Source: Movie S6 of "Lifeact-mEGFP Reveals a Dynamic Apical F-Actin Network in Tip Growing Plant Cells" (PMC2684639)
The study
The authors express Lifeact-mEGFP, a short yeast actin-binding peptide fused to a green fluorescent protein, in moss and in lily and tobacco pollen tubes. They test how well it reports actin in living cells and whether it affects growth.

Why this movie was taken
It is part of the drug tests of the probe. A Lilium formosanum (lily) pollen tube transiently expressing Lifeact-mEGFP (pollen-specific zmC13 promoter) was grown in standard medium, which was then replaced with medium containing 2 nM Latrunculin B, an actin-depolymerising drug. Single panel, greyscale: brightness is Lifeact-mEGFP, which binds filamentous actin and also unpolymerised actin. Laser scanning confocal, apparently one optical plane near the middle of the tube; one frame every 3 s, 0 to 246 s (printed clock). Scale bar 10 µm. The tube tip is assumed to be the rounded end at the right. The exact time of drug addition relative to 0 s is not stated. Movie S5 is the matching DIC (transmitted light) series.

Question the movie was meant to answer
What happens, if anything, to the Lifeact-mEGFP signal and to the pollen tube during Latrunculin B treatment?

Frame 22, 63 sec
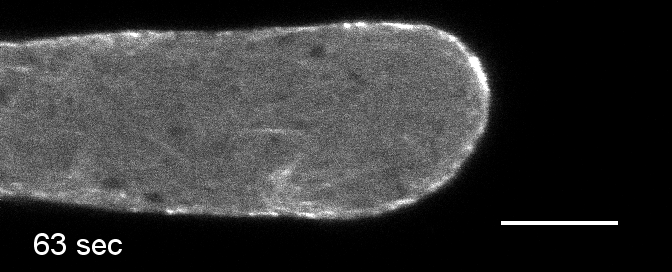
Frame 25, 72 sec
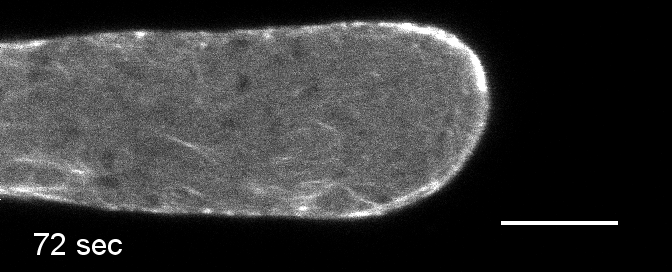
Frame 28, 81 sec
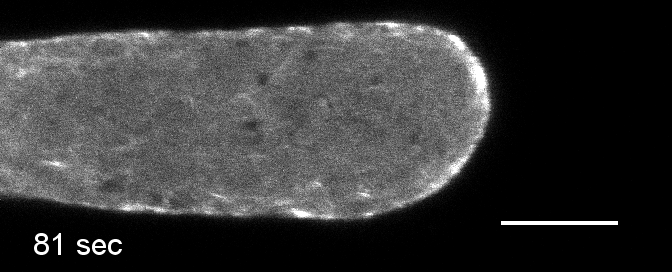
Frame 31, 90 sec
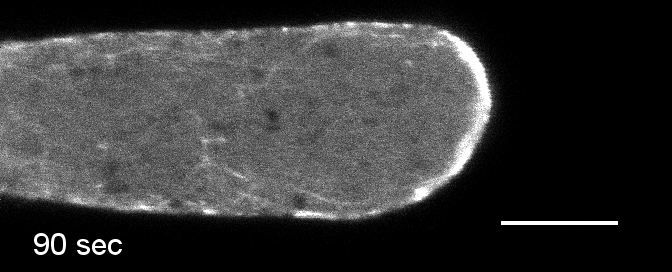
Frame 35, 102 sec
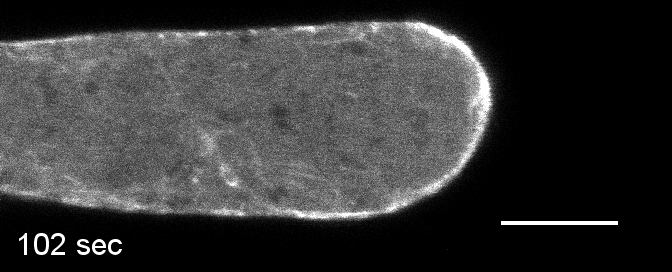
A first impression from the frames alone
A dense apical actin domain holds one shoulder for about 100 s, collapses within about 10 s, then reappears at the apex and travels along the other flank. Seen: Lifeact-mEGFP stays dense on one shoulder from about 60 to 165 s and thins by 168-174 s. Meanwhile a small patch at the extreme apex grows, and the densest signal then shifts about 4 µm along the opposite flank by 189 s (roughly 0.3 µm/s). By 198 s the dense band is back on the first shoulder. Established: low Latrunculin B is expected to weaken fast-turnover actin; a wandering cap is not its simple prediction. Inference: the cortex may behave like a mobile or excitable polarity domain (ROP, calcium or formin based) that persists after growth has nearly stopped and has lost its anchor to the growth axis. Sliding of filaments along the membrane would look similar.

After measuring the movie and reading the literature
Leftover tip actin shifts position after growth stops
In the one drug-stalled lily pollen tube that was filmed, dense cortical actin label spread from the tip onto one shoulder, stayed there for about a minute, vanished within about 10 seconds and then brightened again near the tip; whether anything actually travelled along the cell edge was not established.

What speaks against the finding comes first. The claim that a cap travels needs a directed-motion test, a treated replicate, an untreated arrested movie and a z-stack over time. Only the first could be run. It recovered 58 of 60 synthetic moving bands, but 0 of 3 candidate movements reached p<0.05 (0.27, 0.055, 0.23). Frame-to-frame shifts are near zero. An earlier spectral test favoured movement on the upper side (p 0.006), but it was uncorrected, weak in its own control, and not significant for two of three single events. I therefore withdraw the statement that the cap moved continuously.

What is seen, in 1 of 1 treated tube: growth has almost stopped, about 0.15 µm in four minutes. Cortical actin label is dense at the apex at first. From about 50 to 105 s it broadens onto the upper shoulder, partly by sites 5-11 µm away brightening together at 66-69 s, then disappears from the apex side. The shoulder remains densest until 165 s and clears within 6-12 s, beginning at its apexward edge. This is one collapse. A bright maximum then lies progressively farther along the lower flank, about 4 µm by 189 s, and the dense band is back over the apex and near shoulder at 198 s. Bleaching, drift and splicing are too small to produce it.

The two untreated pollen movies show no such cap, but those tubes are growing, so they do not isolate the drug. Figure 6D matters more: among 3 untreated tubes that had stopped growing, 1 has a bright curved bundle round one side of the apex. An uneven apical cortex may thus belong to growth arrest rather than to Latrunculin.

The best reading is local assembly and loss of leftover cortical actin at changing sites. A bundle turning through the one optical plane, or real sliding, remains possible. Drag by streaming is less likely: features under the upper side move tipward in 4 of 4 windows, opposite to the actin shift, though the measure is coarse. Inclusions do reach the shoulder as it clears, but whole-film correlation is absent. No reporter tests ROP, calcium or formin.

The paper reports disorganised cortical remnants but not this time course. The nearest outside work describes loss of the polar axis of secretion in arrested lily. What is new is a single-tube description, worth a z-stack repeat and no more.

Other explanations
1. True travel of a mobile cap or sliding of filaments along the membrane, about 20%. For: graded onset and clearing edges, remnants, spectral p 0.006 on the upper side. Against: 0 of 3 events at p<0.05, near-zero frame shifts.
2. A curved actin bundle or three-dimensional band turning through the single optical plane, about 20%. For: Figure 6D shows such an apical curved bundle; Figure S1 shows oblique cortical filaments; a filament loop crosses the dome at 159 s. Against: outline and beads are still, so the tube itself does not tilt. Needs a z-stack over time, which does not exist.
3. Dragging by streaming or displacement by organelles, about 10%. For: inclusions and a loop reach the shoulder as it clears; DIC granularity there rises from about 6 to 16 over 108-180 s. Against: DIC features near the upper side move tipward, 0.09-0.17 µm/s in 4 of 4 windows (imposed-shift control recovered), while the actin shifts away from the tip there; whole-film correlations are not significant (p 0.7 and 0.9). The flow measure is coarse (r 0.16-0.25) and includes shoulder and shank.
4. Bleaching, drift or splicing: under 2%.

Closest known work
Nearest opened: PMC2684639 itself: residual disorganised cortical actin after the drug, apical bundle in an arrested tube, variable focal point in moss. Left as new: only the time course in this tube (shoulder dominance, one fast collapse, re-brightening).
PMC5371762 (opened): lily; the fringe is among the first things lost with Latrunculin B or cyanide, and under cyanide secretion spreads across the dome. Differs: secretion and cyanide, no actin cap dynamics.
PMC6258422 (opened, passages): formins AtFH3 and AtFH5 still reach the plasma membrane after 100 nM Latrunculin B; a possible source. Differs: Arabidopsis, no shifting cap in passages read.
PMC7744591 and PMC5540898 (opened by keyword only): no such event in passages found.
Not opened, abstract openings only: PMC5106388 (Cdc42 module and latrunculin A in fission yeast), PMC6030205 and PMC5942846 (ROP1 domain in pollen tubes). The search covers only open papers.

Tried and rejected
Cap travel as an established fact: rejected, 0 of 3. Growth follows the cap: no clear local bulge; advances of -0.18 to +0.28 µm per interval are near bead drift. Organelle displacement: no significant correlation. Streaming drag: flow near the upper side runs the opposite way. Symmetric outward flow: p 0.90. Not used as evidence: path-versus-blinking test (biased null), outer 0.7 µm panel that missed the cortex, and noisy cap centroid, which stays near -2 to -6 µm and crosses zero as several patches coexist. Corrected from my first version: the 'continuous 7 µm shift' claim is withdrawn.

